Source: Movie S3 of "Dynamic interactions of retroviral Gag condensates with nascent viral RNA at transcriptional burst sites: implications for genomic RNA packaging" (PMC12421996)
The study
The authors use live-cell confocal imaging and particle tracking to ask how the retroviral Gag protein behaves in relation to unspliced viral RNA (USvRNA) at its transcription sites in the nucleus.

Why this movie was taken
It is a second live-cell example for quantitative tracking. The cells are quail fibroblasts (QT6 rtTA TRE RC.V8 MS2 stbl) carrying a doxycycline-inducible RSV provirus with 24 MS2 stem-loops, induced for about 16 h. Green: NES1-YFP-MS2-NLS coat protein, which binds the stem-loops to label USvRNA; unbound coat protein is also green, and its NLS and NES keep nuclear background low. Red: Gag-SNAPTag labelled with JF549. The red and green circles are presumably the tracking marks for one Gag focus and one USvRNA focus; other foci are not identified in the paper. Single view, about 1 frame per s; the printed clock runs from about 6 s to 2 min 59 s. Scale bar 2 µm.

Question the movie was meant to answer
How do the positions of the tracked Gag focus and USvRNA focus relate to each other over time?

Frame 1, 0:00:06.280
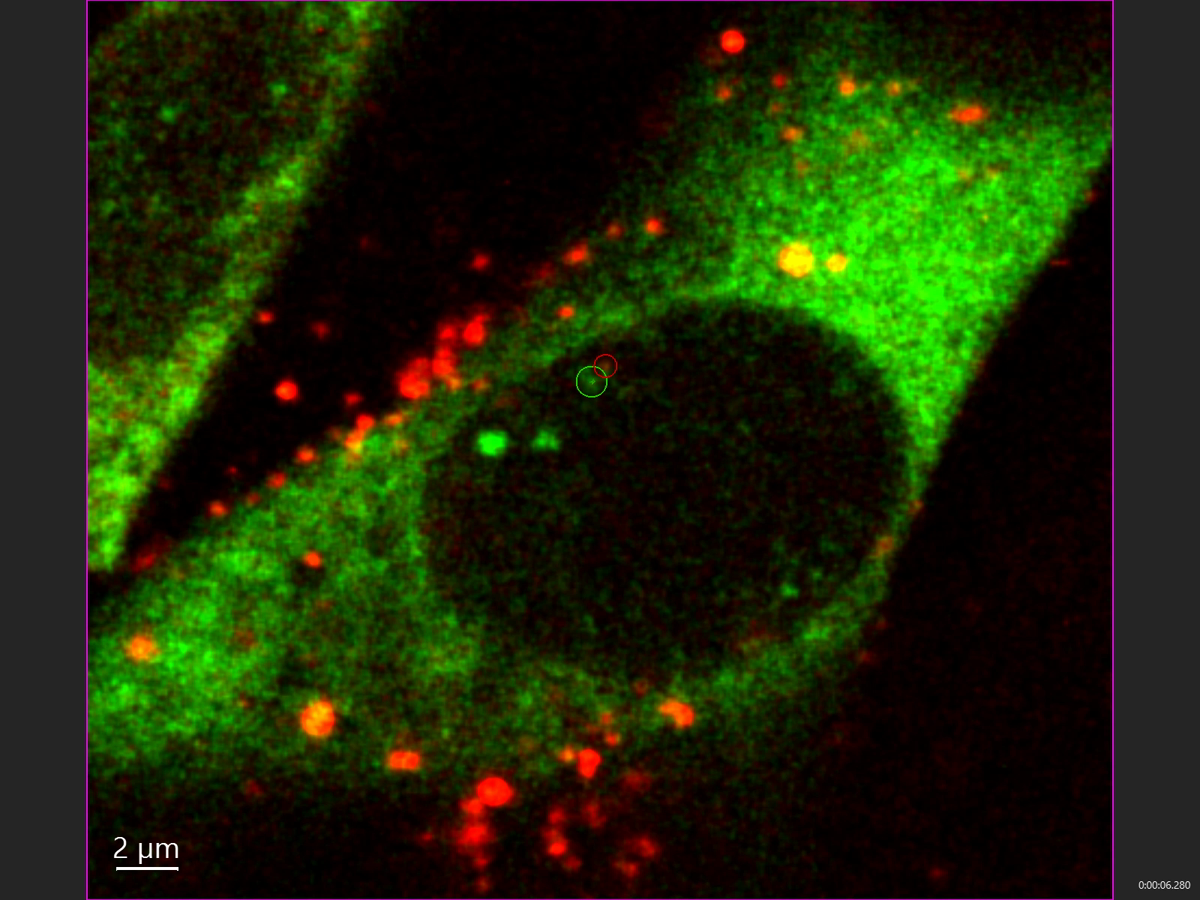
This quail fibroblast transcribes an induced RSV provirus into unspliced RNA, which serves both as Gag mRNA and as the genome that Gag packages. From other work, RSV Gag passes through the nucleus before budding at the plasma membrane: it enters by import signals in MA and NC and leaves by a CRM1-dependent export signal in p10 [PMC7157774]. It may therefore first bind its genome near where the RNA is made, and the tracking tests whether a nuclear Gag focus stays with a USvRNA focus.

After about 16 h of induction, the late pathway is well under way. Gag clusters crowd the cell margins and lie just beyond them, consistent with assembly and probably released particles. Several cytoplasmic Gag foci also carry strong coat-protein signal, suggesting Gag–RNA complexes, though diffuse unbound coat protein contributes there. The nucleus stays dark enough for coat-protein foci to stand out. The brightest, near the nuclear edge, with a weaker one beside it, are probably USvRNA accumulations or transcription sites, and show no obvious Gag.

The tracked pair is much fainter and lies just inside the nuclear rim, Gag on the rim side. The marks are centred roughly 0.7 µm apart, so Gag and USvRNA start as close neighbours rather than superimposed. One frame cannot separate binding from chance proximity.

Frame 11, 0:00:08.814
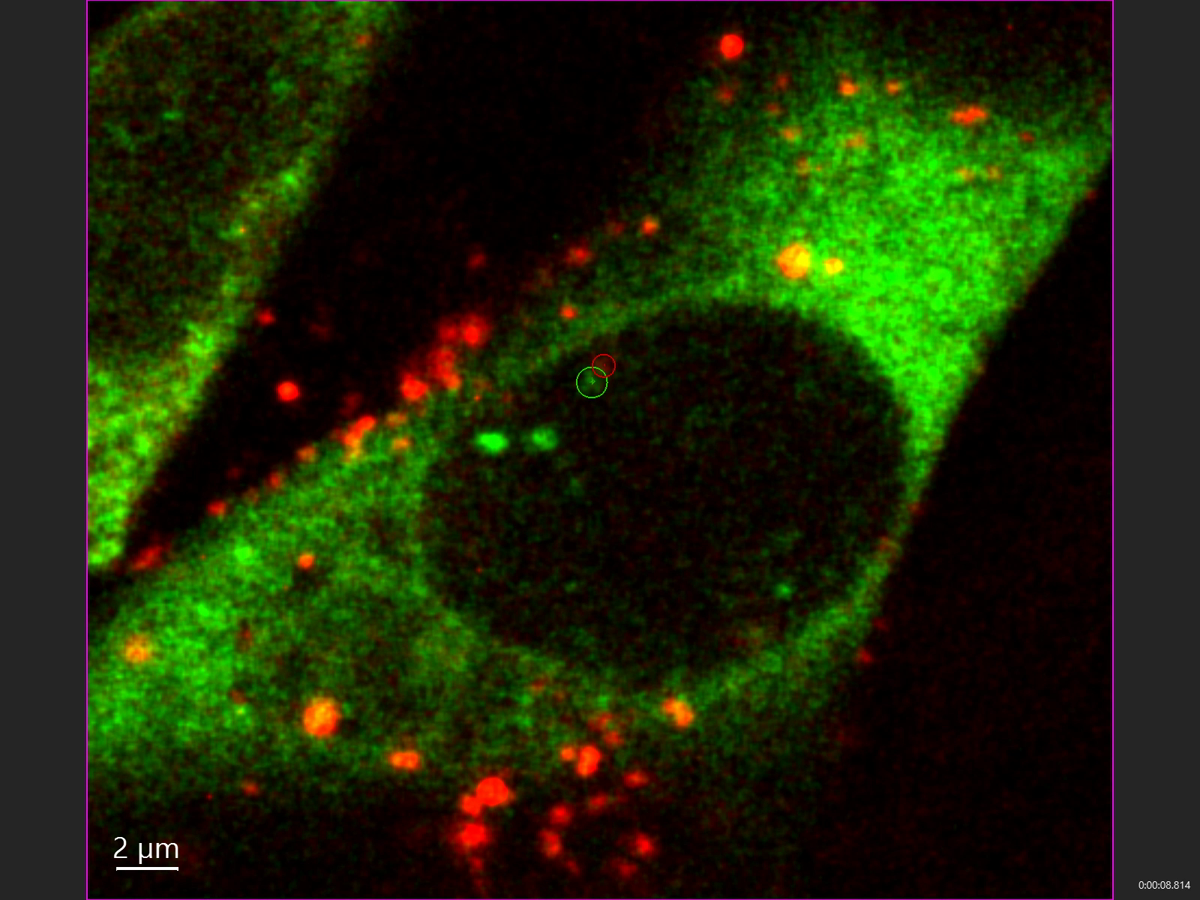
The tracked Gag and USvRNA foci both stay confined just inside the nuclear rim over these 2.5 s. Their marks jitter by about 0.15 µm at most, with no net shift beyond about 0.1 µm, and remain roughly 0.65 µm apart, so the pair neither merges nor separates. The foci are so faint that these positions rest largely on the tracking marks.

In other cells, a freely diffusing nuclear RNA-protein particle often wanders several tenths of a micrometre in this time, whereas a chromatin-bound locus jiggles much less. The USvRNA focus is therefore probably held at a transcription site or in dense peripheral chromatin. Gag appears similarly restrained, perhaps by a shared viral RNA-protein complex, or by independent binding or trapping nearby. With so little movement, coupled motion cannot yet be tested.

The two brighter nuclear RNA foci also hold their places, as expected for anchored sites, still without obvious Gag. The large Gag–coat-protein foci near the nucleus in the cytoplasm shift only slightly and keep both labels, which supports lasting association there.

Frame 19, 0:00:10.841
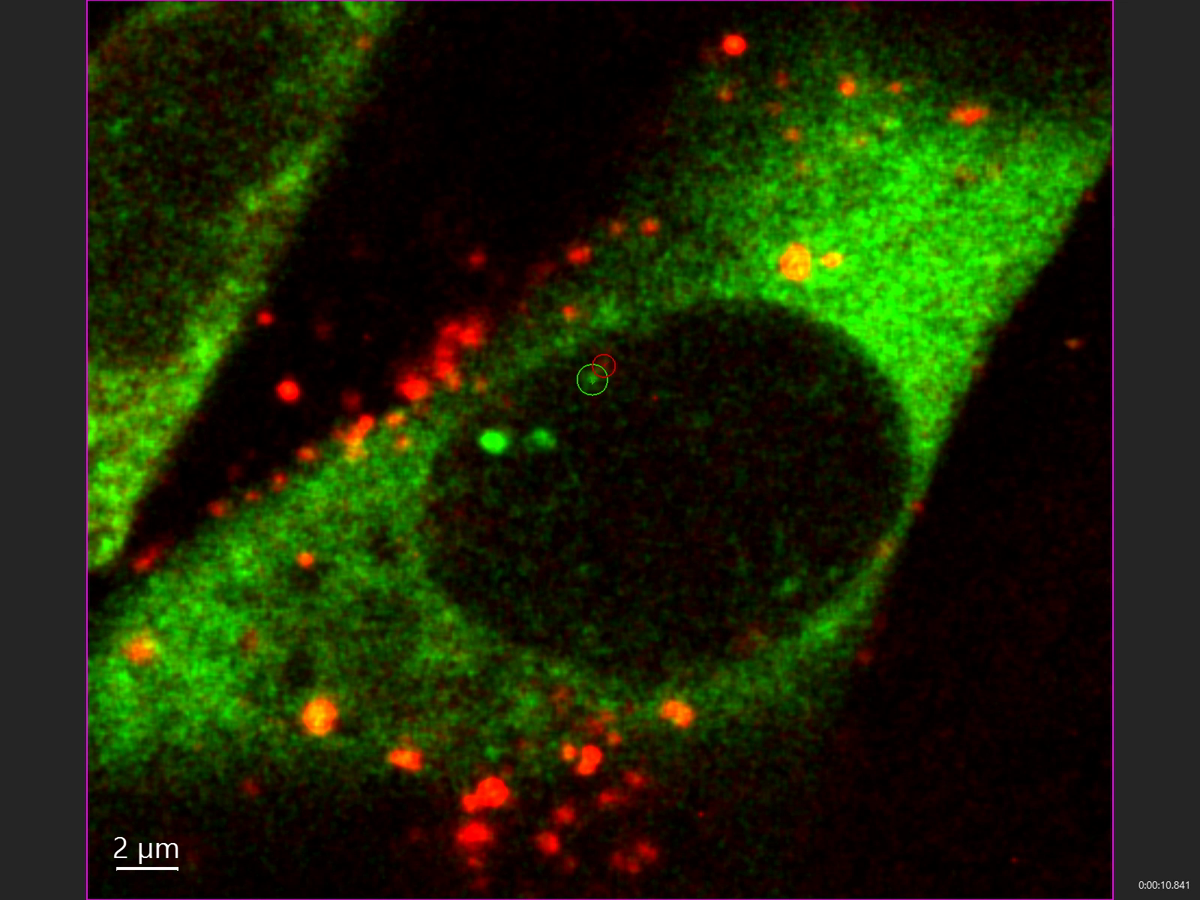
The tracked Gag and USvRNA foci remain tethered or trapped as close neighbours inside the nuclear rim. Their marks end within about 0.1 µm of where they began, and their separation fluctuates between roughly 0.55 and 0.75 µm without a trend. The gap widens slightly midway and then narrows, a change close to localisation error for foci this faint. That fits two particles jiggling within one chromatin neighbourhood, but it neither requires a physical link nor shows that they move as a unit.

The brighter pair of nuclear RNA foci stays anchored and without visible Gag, so a strong USvRNA signal does not by itself mean detectable Gag here. A smaller coat-protein focus near the opposite nuclear edge dims somewhat but stays visible in the same place, so it probably also marks an anchored RNA accumulation whose brightness varies with focus.

The large cytoplasmic foci keep both Gag and coat protein, while some extracellular Gag particles near the cell margin rearrange, as loosely attached particles could.

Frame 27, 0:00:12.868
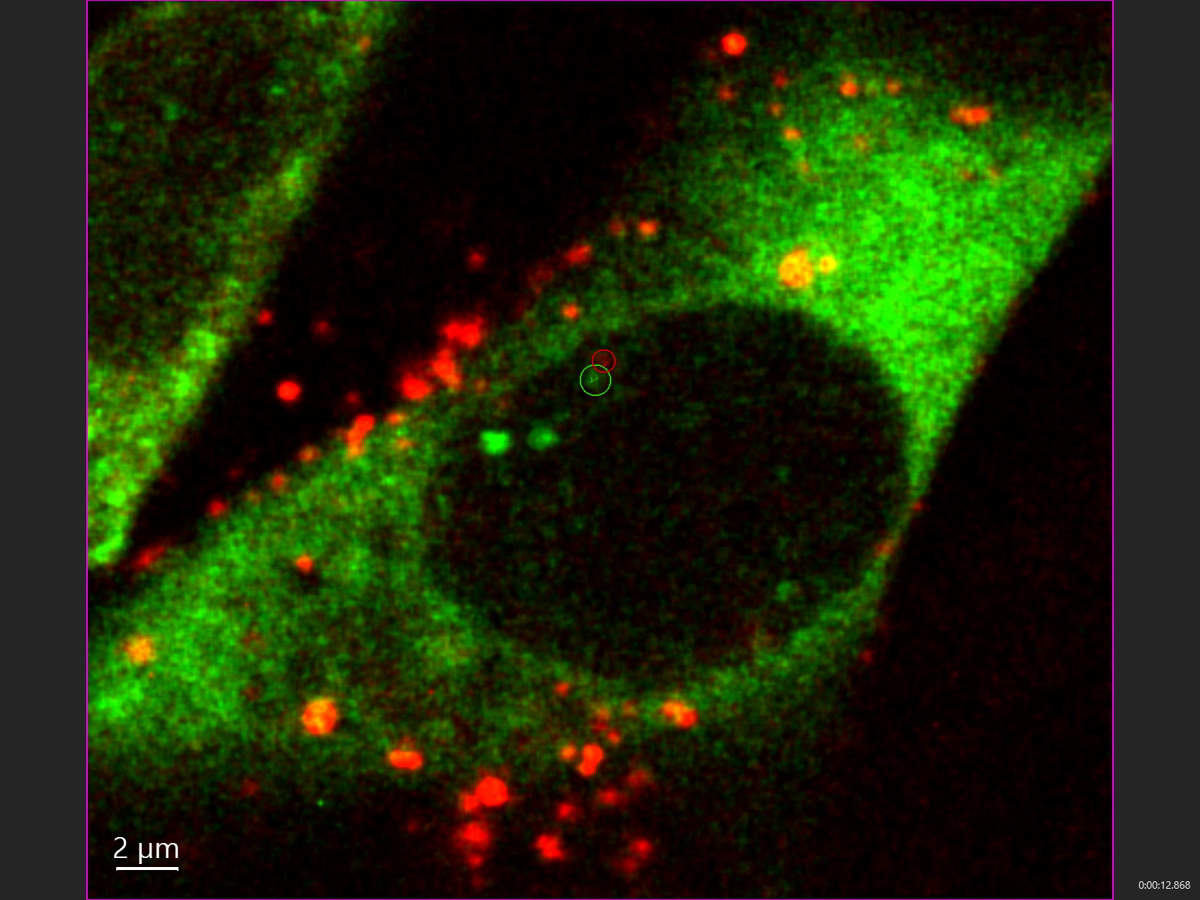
The tracked Gag and USvRNA foci remain confined neighbours at the nuclear rim. Both marks first step about 0.2 µm the same way, away from the nearby bright RNA foci, then USvRNA slips partly back while the gap ends at roughly 0.65 µm. This is the first hint of shared motion, but the bright foci shift slightly too, so nuclear or chromatin movement may carry everything, and one small step cannot show a physical link.

The weak coat-protein focus near the opposite nuclear edge persists in place, as expected for an anchored RNA accumulation.

In the cytoplasm, the large Gag–coat-protein complex moves about 0.2 µm toward the nucleus along with the adjacent nuclear edge, suggesting local cell deformation. Its smaller partner draws closer late in the interval until their outlines touch, without fusing. Outside the cell, an isolated Gag particle disappears within a second, as a freely diffusing released virion could.

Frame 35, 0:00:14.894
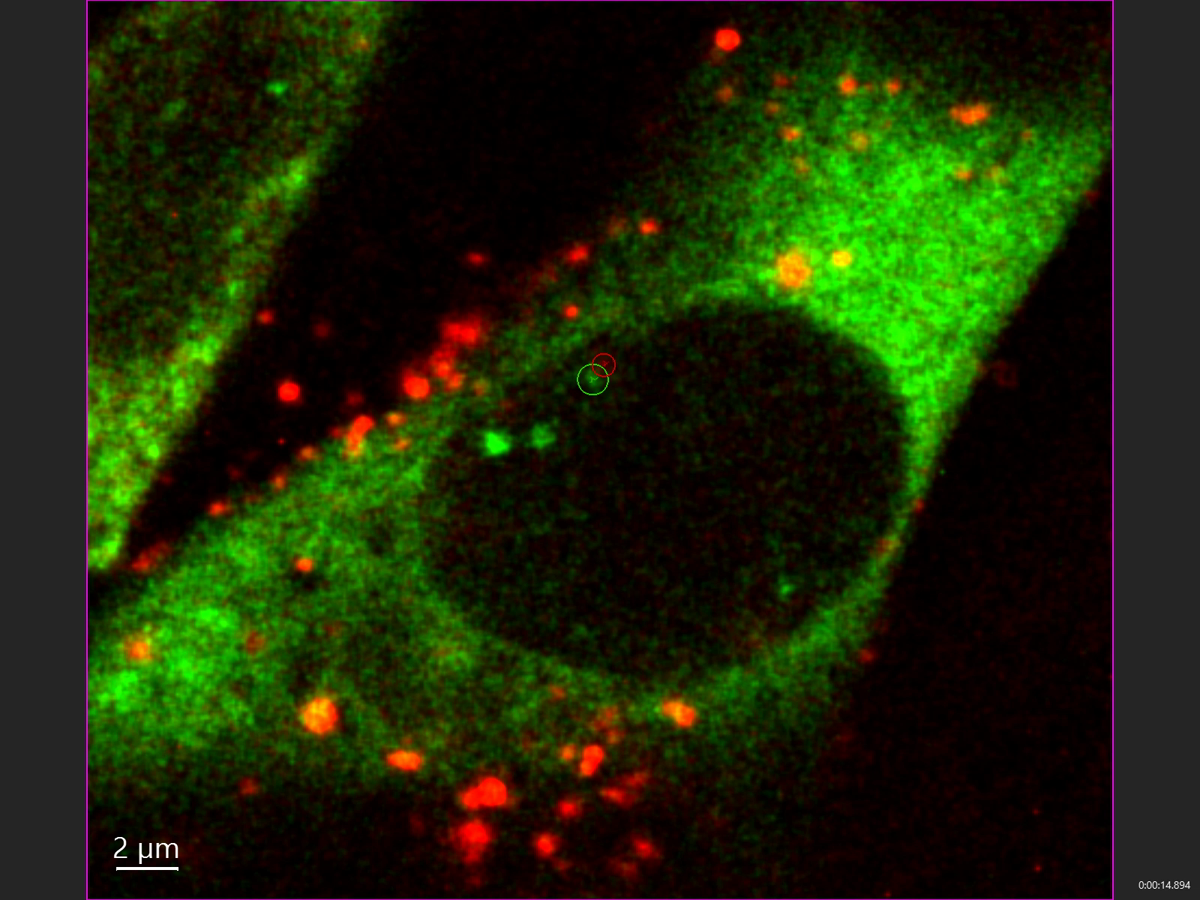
The tracked Gag and USvRNA foci stay confined at the nuclear rim but approach slightly: their gap falls from about 0.65 to 0.55 µm within the first second and stays there. Gag shifts about 0.1 µm inward while USvRNA slips about 0.1 µm sideways, so the two do not step together, weakening the earlier hint of shared motion. A flexible tether allows this, but so do independent jiggling and localisation error in such faint foci.

The weak coat-protein focus near the opposite nuclear edge sharpens where it was. It is therefore probably a persistent, anchored RNA accumulation drifting through focus. The bright nuclear pair remains anchored.

In the cytoplasm, the smaller Gag–coat-protein focus moves away from its larger partner, from about 1.0 to 1.5 µm apart within a second, then stays there. Both keep both labels, so they touched briefly and parted again without fusing, perhaps driven by diffusion or cytoskeletal transport.

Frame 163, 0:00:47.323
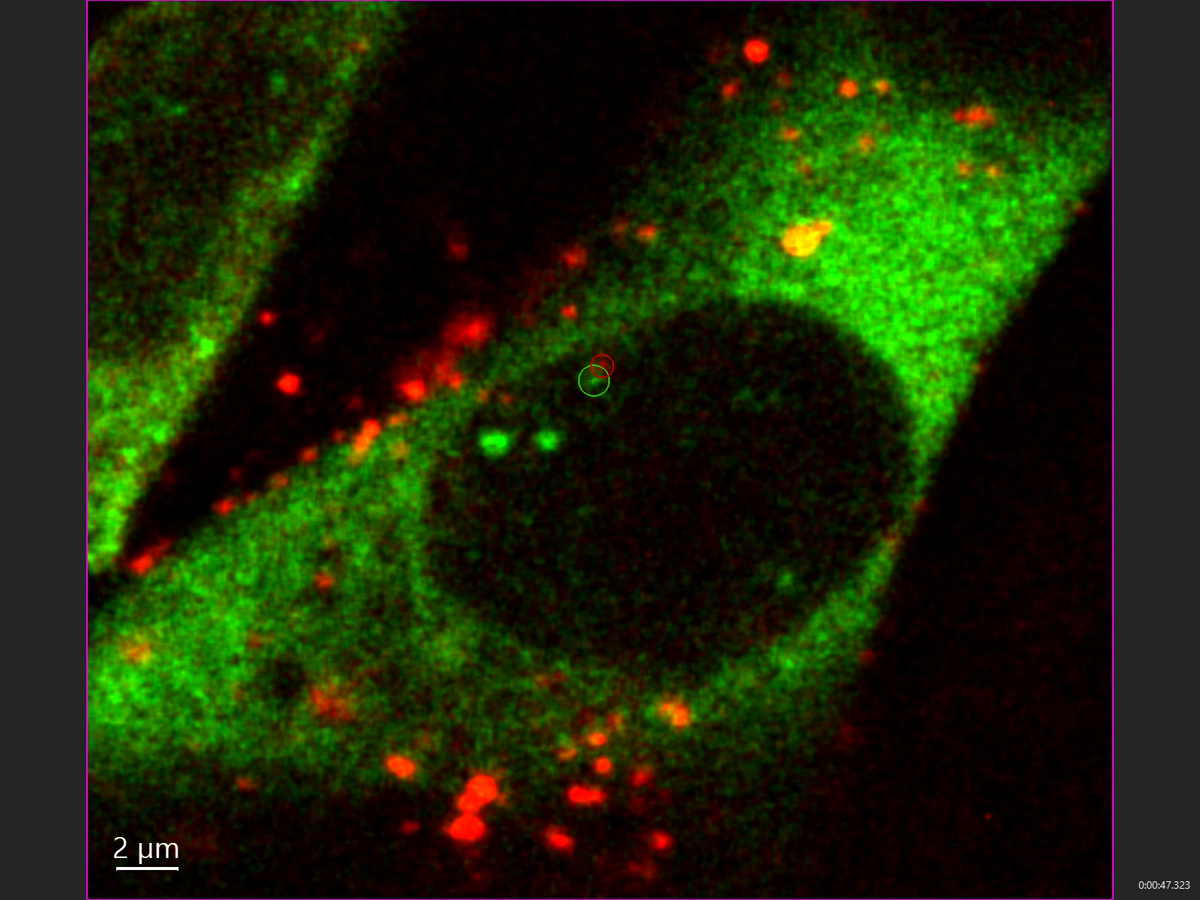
The tracked Gag and USvRNA foci are still neighbours just inside the nuclear rim about 32 s later. Each lies within roughly 0.1 µm of its former place, and their gap, which ranged between about 0.4 and 0.85 µm, is about 0.55 µm. Over this time a freely diffusing particle would probably have left, so confinement is now much better supported. From about 0:22 to 0:28 the USvRNA focus nearly doubles in brightness while Gag does not, either because it passes through best focus or because more RNA briefly gathers there. The bright USvRNA foci and the weak one near the opposite rim also persist, consistent with anchored RNA. A common viral complex could hold the tracked pair, but so could separate anchors in one chromatin neighbourhood.

Cytoplasmic complexes are far more mobile. The large Gag–coat-protein focus beside the nucleus has moved about 1 µm away from it; its smaller partner wanders off to about 2 µm, returns, and from about 0:31 stays joined to it as a dumbbell that begins to fill in at the neck, suggesting tethering or coalescence. At the cell margin beyond the opposite side of the nucleus, two Gag foci likewise meet at about 0:46. In the nearby cytoplasm, a large Gag focus dims and blurs from about 0:43 while its neighbours stay sharp; it probably leaves the focal plane by itself, though partial dispersal is possible.

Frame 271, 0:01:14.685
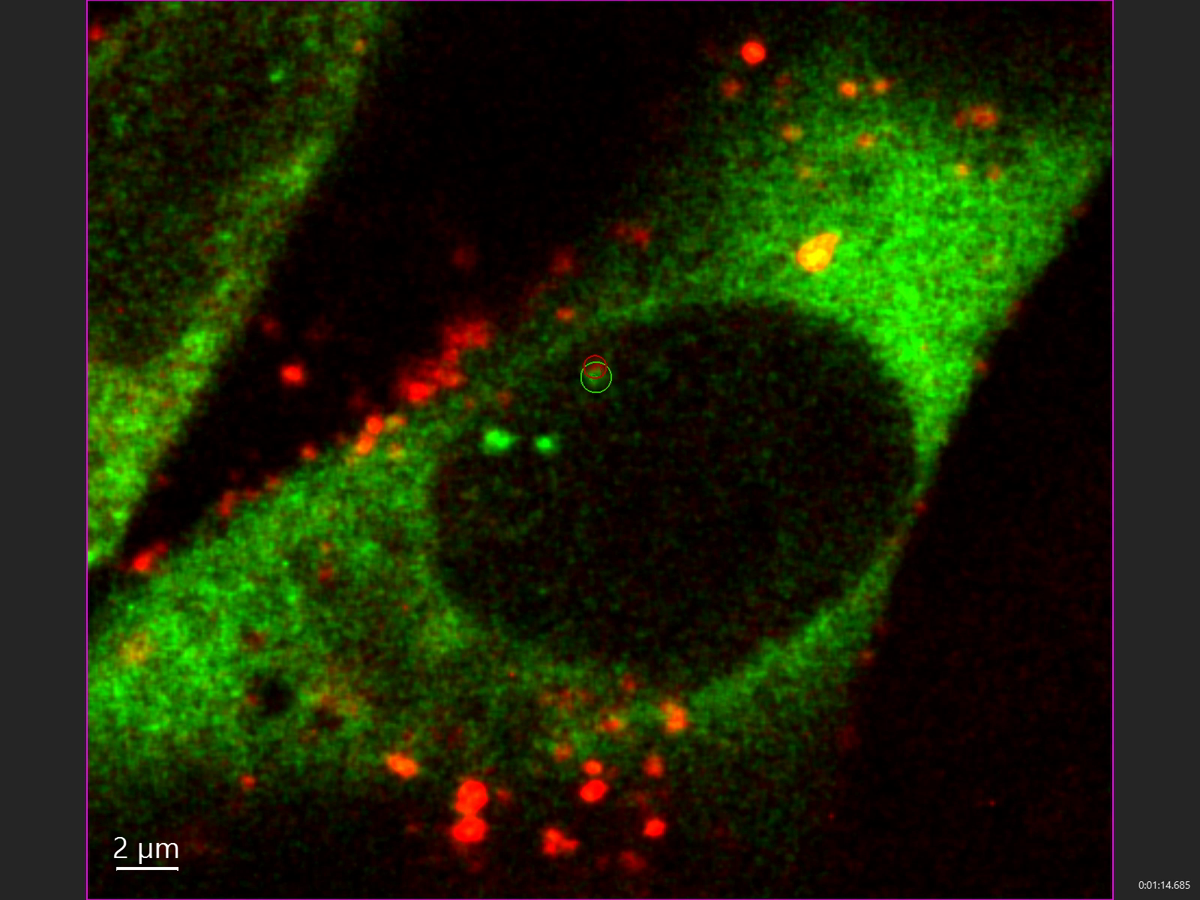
The tracked Gag and USvRNA foci draw closer at the same spot inside the nuclear rim without becoming superimposed. At about 0:56 the Gag mark hops roughly 0.3 µm toward the RNA, then returns over about five seconds as the USvRNA mark strays the other way, so the gap swings from 0.3 to about 0.75 µm; Gag is at its faintest during the hop, so localisation error may explain that part. Near 1:10 Gag slides about 0.2 µm along the rim, and over the last nine seconds the gap stays between about 0.35 and 0.55 µm, ending near 0.35 µm. Repeated approach without lasting separation for over a minute favours a shared viral RNA-protein complex or flexible tether. However, separate anchors in one chromatin pocket could still explain it.

The bright USvRNA pair stays anchored, still without obvious Gag. The weak coat-protein focus near the opposite rim has dimmed gradually and is no longer distinct in the last seconds; it may have left focus, but RNA release is possible.

In the cytoplasm, the two joined Gag–coat-protein complexes become a more compact, pear-shaped body as the neck between them fills, supporting coalescence. Outside the cell, a bright Gag particle appears beside the far margin and vanishes within about a second, like a drifting released virion.

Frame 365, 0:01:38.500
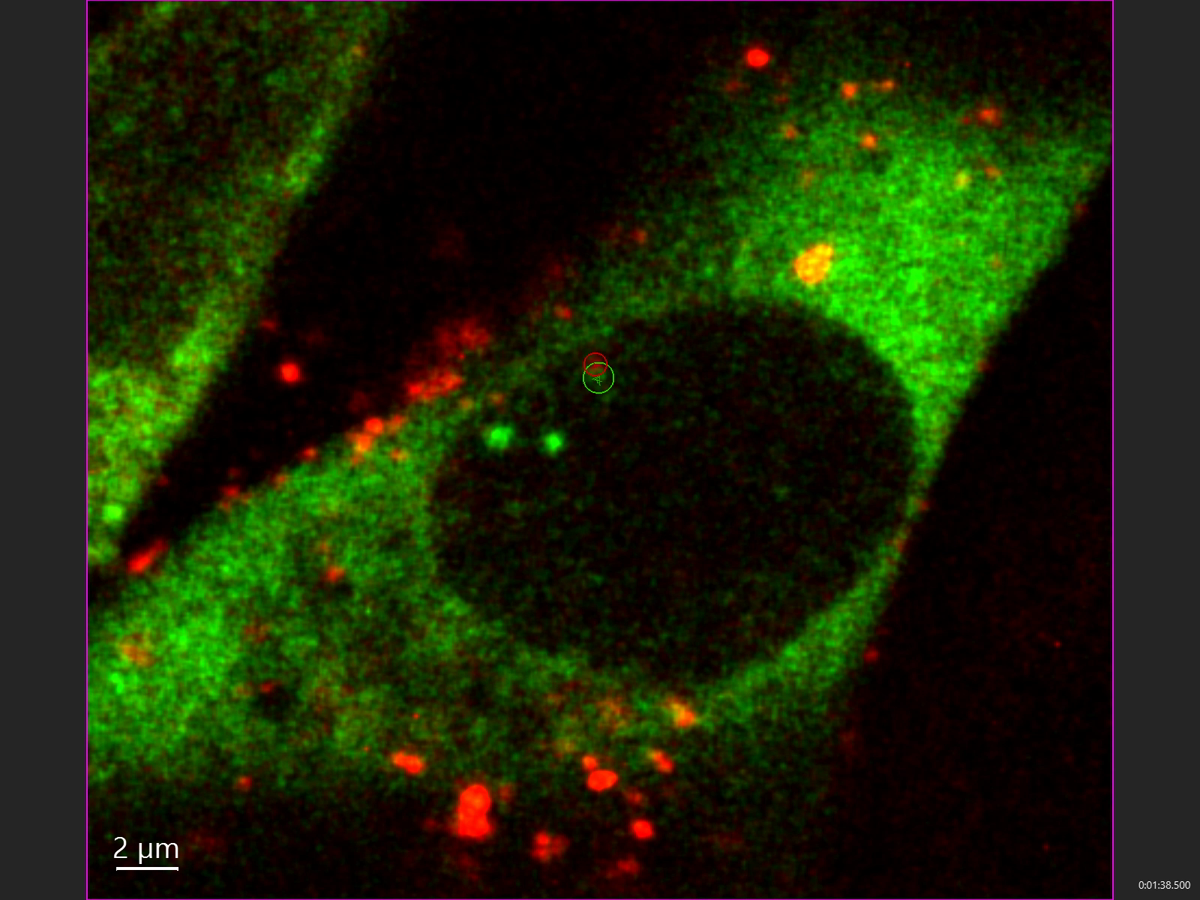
The tracked Gag and USvRNA foci stay confined to the same site inside the nuclear rim for another 24 s, but their gap reopens from about 0.35 µm to as much as 0.65 µm near 1:32, ending at about 0.45 µm. Each ends within about 0.1 µm of its starting place, so the closer approach was one state of a fluctuating pair rather than a progressive merger. A loose tether within one viral RNA-protein complex fits, but the renewed gap also leaves room for independent anchors in shared chromatin.

The bright USvRNA foci remain beside each other, now about 1.75 rather than 1.6 µm apart, as flexible chromatin allows; neither gains obvious Gag. The weak focus near the opposite rim is still not distinct, which fits dispersal or lasting loss from focus.

The coalesced cytoplasmic Gag–coat-protein body stays single and shifts about 0.4 µm back toward the nucleus, supporting stable association. In the neighbouring cell's cytoplasm, a coat-protein focus without obvious Gag appears late, possibly a mobile USvRNA particle entering focus.

